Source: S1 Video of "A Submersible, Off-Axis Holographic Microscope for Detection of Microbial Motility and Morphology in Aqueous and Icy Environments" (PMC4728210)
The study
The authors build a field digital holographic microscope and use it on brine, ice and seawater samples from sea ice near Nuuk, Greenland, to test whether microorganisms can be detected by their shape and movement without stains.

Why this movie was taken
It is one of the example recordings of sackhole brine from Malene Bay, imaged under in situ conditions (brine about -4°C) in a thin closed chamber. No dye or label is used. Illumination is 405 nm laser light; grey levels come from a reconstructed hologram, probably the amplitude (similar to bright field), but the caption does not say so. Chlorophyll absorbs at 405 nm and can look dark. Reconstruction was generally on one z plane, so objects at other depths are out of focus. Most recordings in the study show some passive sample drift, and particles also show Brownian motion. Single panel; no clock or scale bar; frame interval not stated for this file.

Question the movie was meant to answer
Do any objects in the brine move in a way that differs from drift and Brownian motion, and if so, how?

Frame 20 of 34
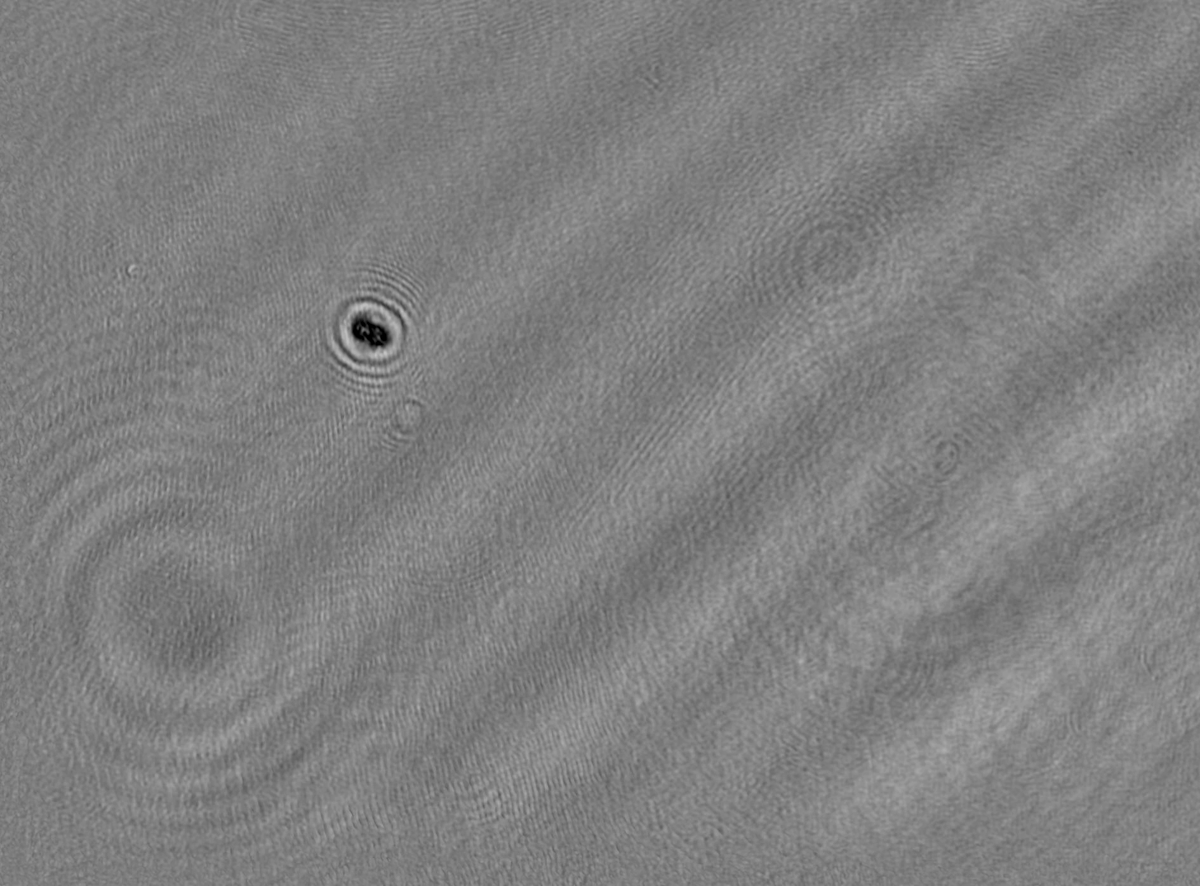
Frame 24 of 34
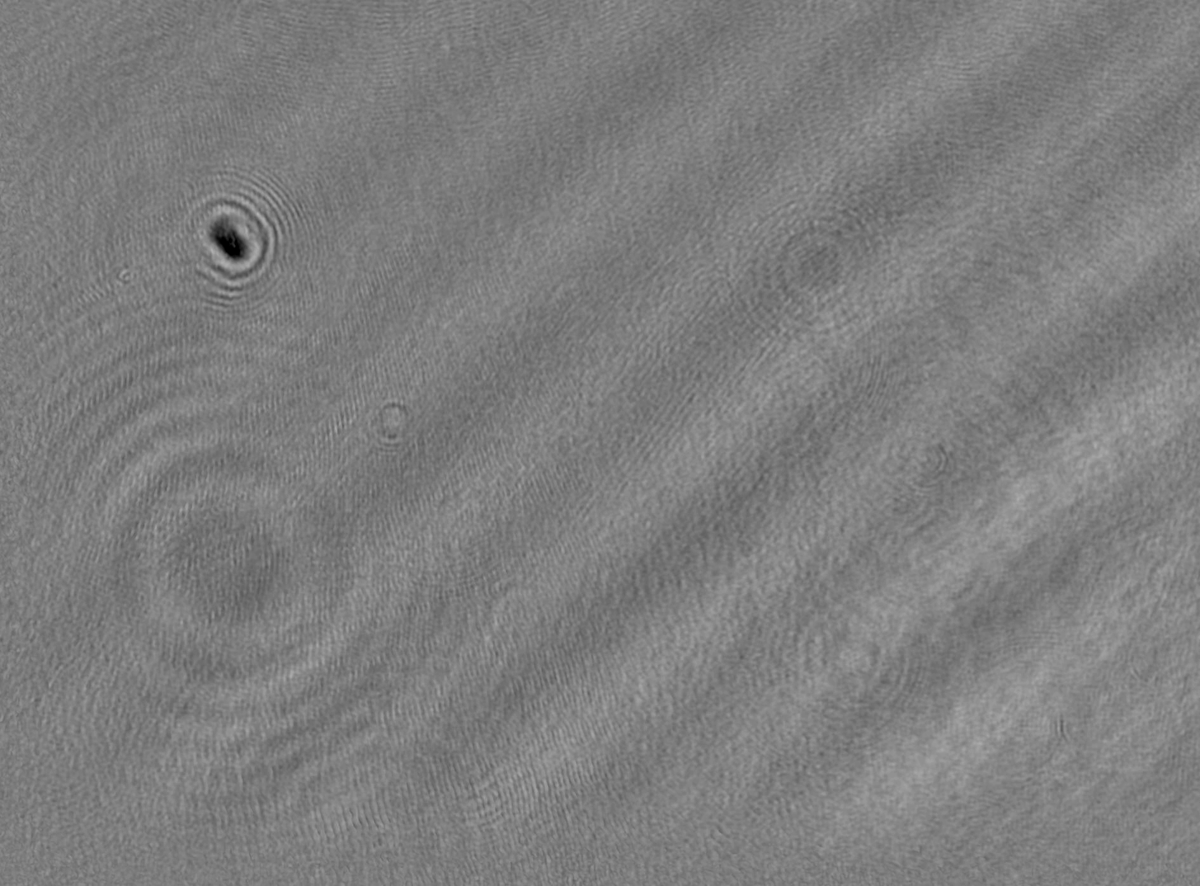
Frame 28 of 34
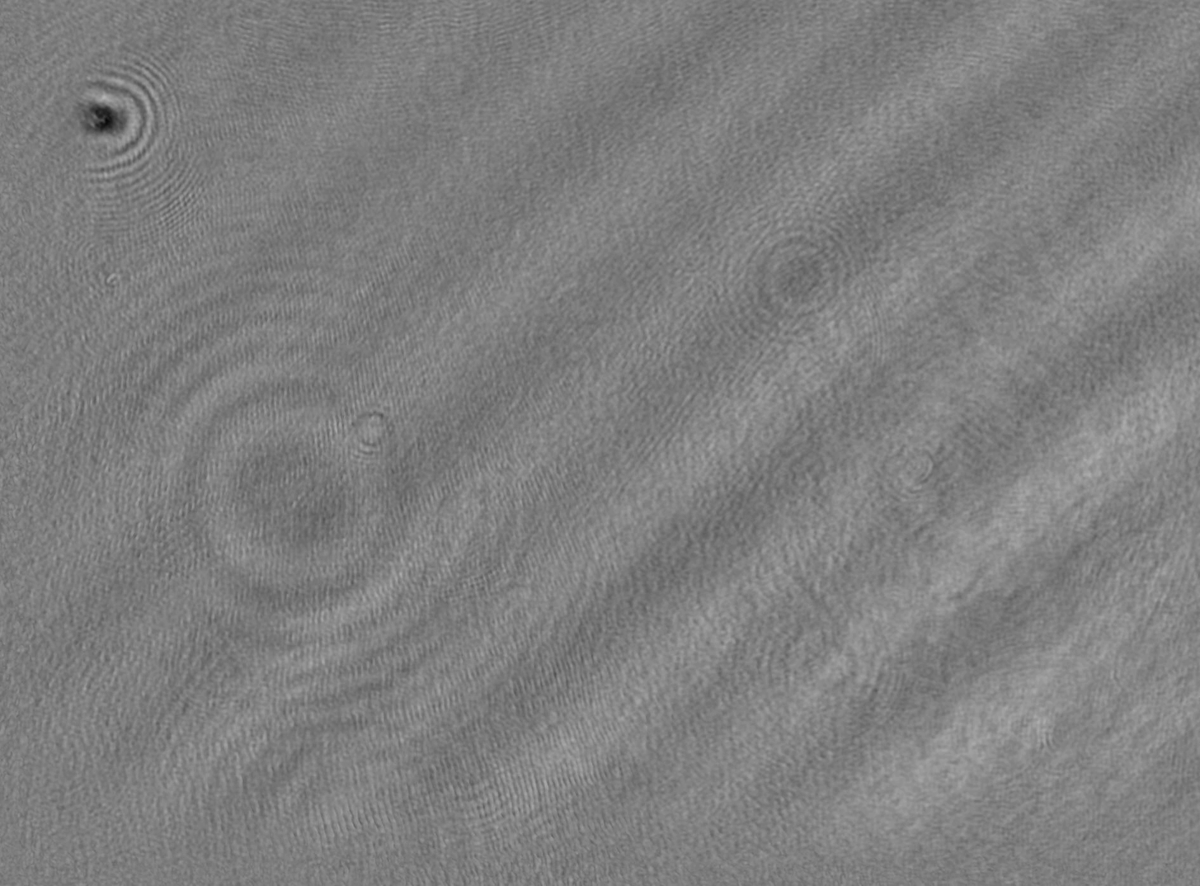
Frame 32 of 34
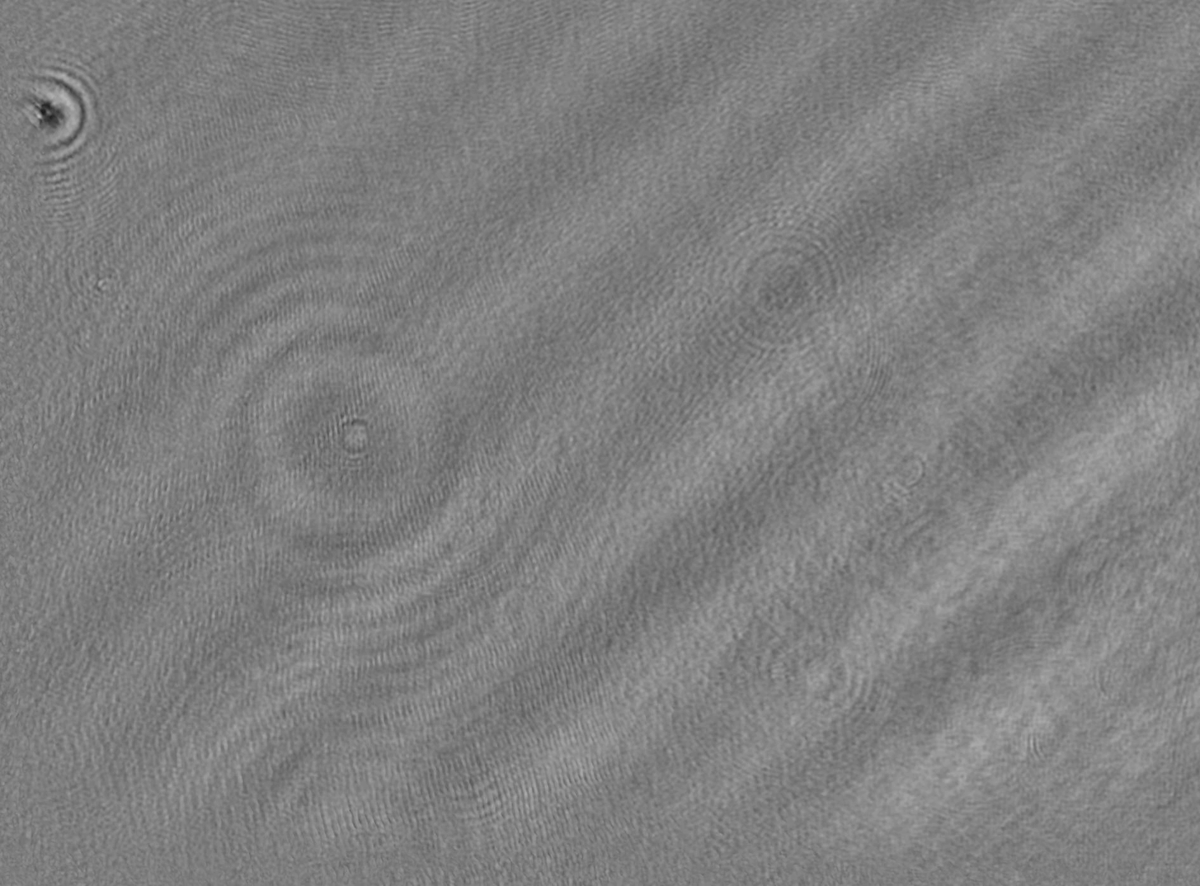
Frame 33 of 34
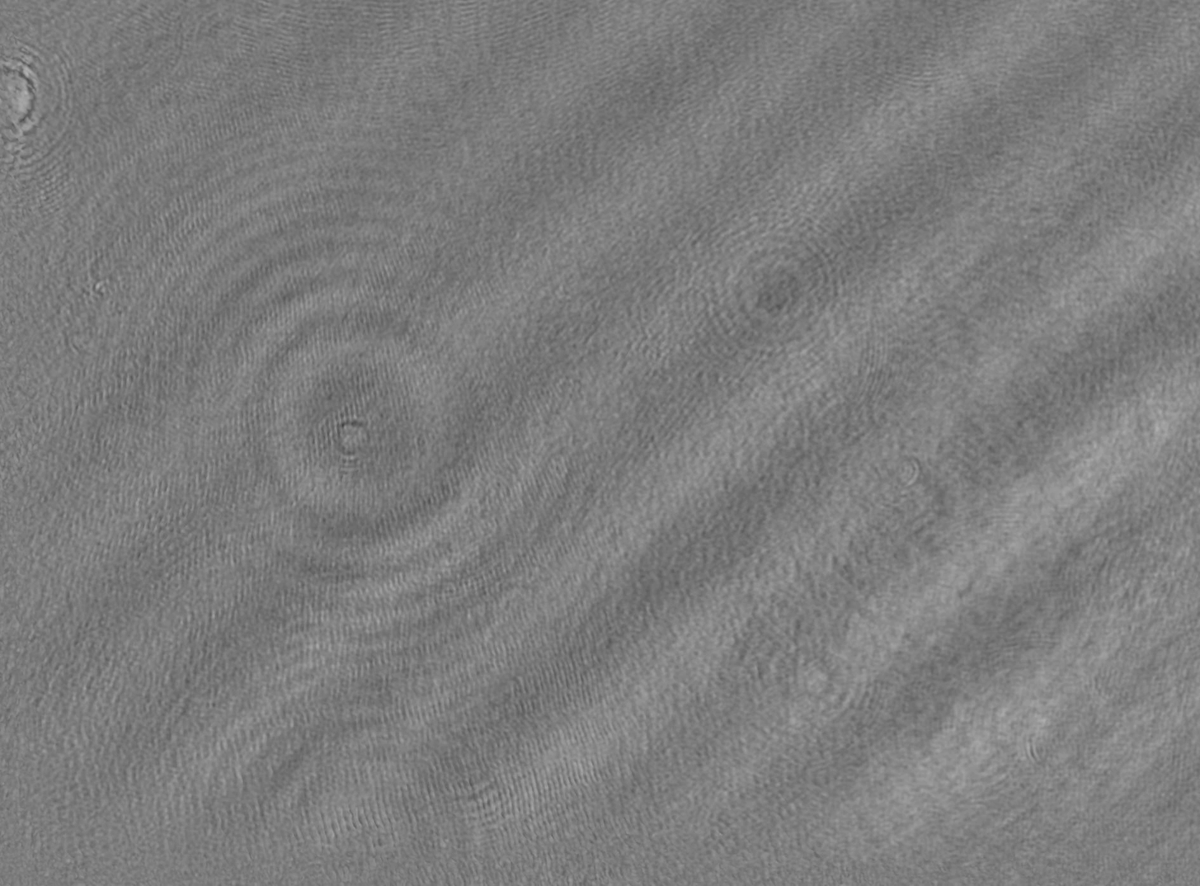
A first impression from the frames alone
The swimmer nearly stops, its body swings, and it restarts on a flatter course. Seen: after about 25 frames of nearly constant advance, the step shortens at frames 27-28. The cell then barely moves through frames 30-31, with one tiny step slightly backward. At frame 32 it jumps off at most of its earlier pace, roughly 20-30 degrees flatter than before. Drifting particles and the defocused second body keep moving, so only the repeated frame 28/29 is a playback effect. Known: some flagellates reorient through a brief change in flagellar beat. Inference: this is an active stop-and-turn at about -4°C, and the clearest sign here of behaviour rather than mere transport. It happened once, near the field edge, so the cause is unknown; the cell may have spent part of the time moving in depth.

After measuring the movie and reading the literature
Fast ice-brine swimmer halts briefly, then restarts
In one recording of brine at about -4°C, the single large, fast swimming cell stopped advancing across the image once, for about half a second, changed its apparent body angle and moved on; whether it truly paused or partly moved in depth is not settled.

The test that would settle this, a 3D track from the original hologram, cannot be run on the released video. What follows rests on one event in one cell.

A dark, elongated cell, probably a chlorophyll-bearing eukaryote, crosses the field in brine at about -4°C. The first reader said that near the exit edge it almost stops, swings its body and restarts on a flatter course.

The halt is real in the image plane. Over frames 2-26 the drift-corrected step is 55 +/- 3 px and never below 47. It then falls to 45, 22, 6 and 7 px and returns to 41. Between frames 28 and 31 the cell moves only as much as the fluid drifts. Centroids hold within 1-2 px under six settings. Repeated frames were removed, and three of three passive particles move evenly throughout. With 28 unique frames in the paper's 7 s, the stop lasts about 0.5 s and the slowing about 1 s.

Two phrases need trimming. The 'backward' step is drift plus a few pixels of shape change. The new course is 22-33° flatter than just before, but the cell had already curved between 25° and 59°. The outline becomes nearly round at frame 27 and its axis then shifts, though one-sided edge fringes make the angles rough. The same fringes at entry come with no slowing.

Depth is the weak point. A coarse refocusing estimate, calibrated on simulated cells with and without one-sided fringes, rises by perhaps 15-25 µm over frames 27-31; full speed needs about 40 µm. Taken one interval at a time, two of the three slow intervals could be mostly depth motion. Only 28-30 shows no change in either direction, single readings can err badly, and a second depth method failed. I put a true pause or strong slowing at about 60% and a dive or pitch at about 28%. No object was visible at the site before arrival in 4 of 4 frames, by a measure that does detect faint particles; a transparent one is not excluded.

No tracked object in S2 (one) or S9 (two) halts, and S5 and S8 were only viewed. None is a comparable fast cell.

Fig 6D already plots the halt as an unmarked clump of bodies; the text gives only the speed. Short stops with turning are well known: Phytophthora zoospores stop for 0.37 s on average, and two algae switch among stop, swim and reorientation. What remains new is only the subzero setting, for one unidentified cell, with cause and flagellar action unseen.

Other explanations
1) Pitch or dive: the cell keeps much of its speed but along the optical axis (about 28%). For: near-round outline at frame 27, rising defocus estimate, compatible speed in two of three slow intervals. Against: equal estimate at 28 and 30; total rise falls short of full speed. 2) Contact with an unseen object or wall (about 8%). Test: contrast at the halt site before arrival was ordinary in 4 of 4 frames (1.05-1.42, background median 1.06-1.33), while the same measure finds a faint particle and ring (3.9-5.6); a transparent or out-of-plane object is not excluded. 3) Edge optics or reconstruction artefact (about 3%): explains one-sided rings and some of the angle change; entry control and about 130 px of missing advance argue against. 4) Uneven timing or splicing (<1%): drift tracks are even. 5) Stop triggered by 405 nm light: a possible cause of a true pause, untested.

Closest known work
Nearest: PMC9068220 (opened), Phytophthora zoospores: runs broken by speed drops, sometimes near 0, then a new direction; mean stop 0.37 s, run 1.0 s, 58 cells. Same: short stop with turn. Differs: faster cells, zoospores in water, flagella resolved, many events. PMC7616082 (opened): Pyramimonas octopus run-stop-shock, stops of order 10 s, shocks <0.1 s; mentions 0.2-1 s shocks in other algae triggered by strong light or touch. PMC13478290 (opened): alga with Swim/Stop/Reorient states, reorientation 0.04 s with brief slowing. PMC11902266 (opened at passages): same group's survey including Nuuk; no stop-turn in the passages found. PMC5325543 (abstract only): Euglena photophobic rotation and tumbling. Left as new: only the setting, one possible event at in situ subzero temperature.

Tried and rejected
Repeated frames: only 28/29 lies in the window, removed. Uneven intervals: rejected by three drift tracks. Edge artefact as sole cause: rejected by the entry control; one-sided fringes changed simulated depth readings by 3 units or less. Visible obstacle: none found. Ring-centre tracking: failed, fits ran to the search limit. Depth by profile matching: scattered 4.5-73 µm, not used; taken alone it would not support constant depth. Ring-energy depth: kept as a rough bound; compressed below about 24 µm, template-dependent, at large depth some templates saturate near 30, which weakens the upper bound. Apparent 1-frame stall of an S9 object (frame 39, step 0.4 px): not counted; it coincides with a static mark near (98,197) and is followed by a 10.9 px catch-up. S2 halt: not found after removing 55 repeats.

